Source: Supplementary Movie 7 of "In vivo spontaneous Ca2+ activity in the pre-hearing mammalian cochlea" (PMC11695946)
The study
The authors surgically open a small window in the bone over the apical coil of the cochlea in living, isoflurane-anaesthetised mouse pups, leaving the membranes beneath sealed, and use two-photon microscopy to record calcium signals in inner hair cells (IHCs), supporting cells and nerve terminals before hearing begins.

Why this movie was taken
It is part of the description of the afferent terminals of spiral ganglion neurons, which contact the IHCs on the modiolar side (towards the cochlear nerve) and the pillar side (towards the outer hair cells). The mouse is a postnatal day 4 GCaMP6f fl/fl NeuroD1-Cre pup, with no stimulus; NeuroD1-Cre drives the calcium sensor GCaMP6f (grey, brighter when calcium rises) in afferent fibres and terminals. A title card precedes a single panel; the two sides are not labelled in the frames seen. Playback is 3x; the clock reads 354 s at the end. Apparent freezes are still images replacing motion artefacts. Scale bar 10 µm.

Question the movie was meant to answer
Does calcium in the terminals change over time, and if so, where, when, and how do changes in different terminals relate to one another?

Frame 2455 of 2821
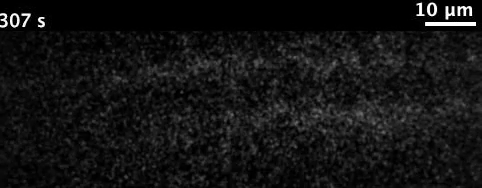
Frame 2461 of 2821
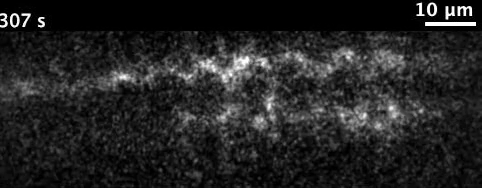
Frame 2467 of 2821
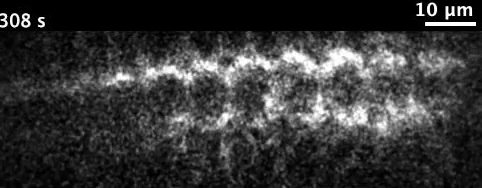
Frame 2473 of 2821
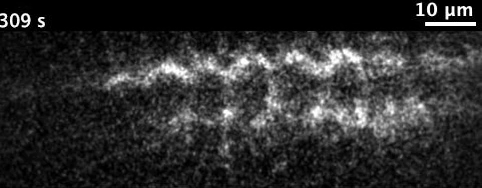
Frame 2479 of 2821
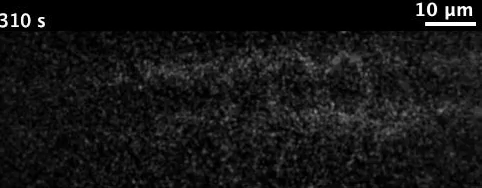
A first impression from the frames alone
Fast sweep of afferent calcium along the row, opposite in direction to the second burst. Seen: at 307 s the fading end is already active while endings at the other edge are near rest. By 309 s the far fading end has dimmed and the other edge is at its brightest, about 90 µm away and about 1.5 s later, giving an apparent speed of about 60 µm/s. The second burst (frames 1897-1909) started at that other edge and moved the opposite way. Established: calcium waves in supporting cells of the immature cochlea generally travel several times more slowly than this. Inference: a supporting-cell front meeting the row obliquely could sweep it at a high apparent speed, or one shared signal could reveal graded hair cell thresholds. Because the direction reverses between bursts, a fixed threshold gradient alone explains the order poorly.

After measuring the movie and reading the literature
Nerve endings light in varying order along hair-cells
In one recording from a living mouse pup, calcium bursts in the nerve endings under hearing cells ran in different orders along the row, but the burst picked out here began at two places rather than sweeping once across, and the paper already reports spread at about this speed in the hair cells themselves.

Before hearing begins, supporting cells trigger bursts in groups of inner hair cells, which excite the nerve endings beneath them. The first reader saw the third burst cross the row of endings at about 60 µm/s, opposite to the second.

First, what could not be tested. Neither hair cells nor supporting cells are labelled in this movie, so the trigger, its angle and the start points are inferred, and the third burst rests on three different images.

What is seen: in the third burst the left end is already past its sampled maximum when the right end is only beginning to rise. The second burst runs the other way, right to left at roughly 35-48 µm/s in both terminal bands, and stops halfway. The first is nearly simultaneous over most of its width. So 1 of 3 bursts is a clean one-way order. Scan timing, saturation and held frames do not explain the patterns, though a focus change at the dim field edges remains possible.

The third burst is not one sweep. Endings at the left edge and near 45 µm are early, those near 32 µm and 60 µm late. The two bands agree (rho 0.81), and the early site near 45 µm exceeds noise in both. Straight-line fits give 130-195 µm/s, the left 33 µm alone 57-80 µm/s, and without the ends little direction remains. The quoted 60 µm/s is field width divided by two frame intervals.

Elsewhere the support is mixed. In Movie 6, 5 of 6 terminal events show a trend, 2 rightward and 3 leftward; two early sites appear in 2 of 5. In Movie 2, 2 of 8 hair-cell events are ordered, both rightward. In Movie 5, neither of 2 is one-way; both start mid-row and spread to both sides. In all three two-site bursts one site lies at the field edge, so a separate burst entering is possible.

Variable order is expected if each burst spreads from wherever it is triggered. It argues against a fixed threshold gradient, as the reader said. An oblique supporting-cell front is possible but unneeded.

The source paper already timed this spread in hair cells at 61 ± 38 µm/s, three times the supporting-cell wave (Fig. 5f), and Supplementary Fig. 7 shows hair cells lit well beyond a wave. Its terminal figures, including Supplementary Fig. 8, are too compressed in time to show order. Since terminal signals were largely lost without otoferlin, their order most simply copies the hair cells'.

What is left as new is small: order read in the endings, and bursts that may start at two places. Imaging supporting cells and endings together at 10 Hz would settle it.

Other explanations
1. Oblique supporting-cell front (about 12%). For: geometry can raise apparent speed. Against: two early sites with a late gap; the paper saw no calcium rise in supporting cells between active hair cells outside the wave area. Test needed, front angle in supporting cells: cannot be run on this movie.
2. Fixed threshold gradient (about 5%). Against: burst 2 runs right to left, and burst 1 is nearly flat where burst 3 is not.
3. Shared signal with cell-by-cell rise differences that vary between bursts, for example efferent inhibition (about 15%). For: the trough near 32 µm is local; skipped hair cells are reported. Against: does not give the ordered burst 2.
4. Imaging artefact (about 3%): scan timing, saturation and held frames checked; edge focus not excluded.

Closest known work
Nearest: PMC11695946 (source, opened): same fast spread and speed range in hair cells, 75 events. Left as new: onset order read in the endings, its change between bursts, and two early sites within one burst.
PMC13237392 (2026 review, passages opened): repeats the fast hair-cell spread, mechanism unknown, suggests potassium build-up; terminals only as jointly recruited.
PMC6077211 (passages opened): explants, random wave sources and directions, one hair-cell burst delayed relative to its neighbours; no terminals found.
PMC6262317 (passages opened): explants, wave size and velocity.
PMC7015667 (passages opened): P2RY1-dependent joint activation in explants; no in vivo onset order found.

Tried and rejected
Line-scan explanation: rise fraction does not vary down the image. Saturation: at most 1.3% of pixels, and the less saturated lower band agrees. Single linear sweep for burst 3: rejected by the early site near 45 µm, which survives a noise test, and by loss of slope without the ends. Fixed order in all bursts: rejected by burst 2 and Movie 6. Not used: Movie 6 event at 0-1.4 s (starts with the recording) and Movie 2 event at 317 s (merges separate events over 8.4 s).

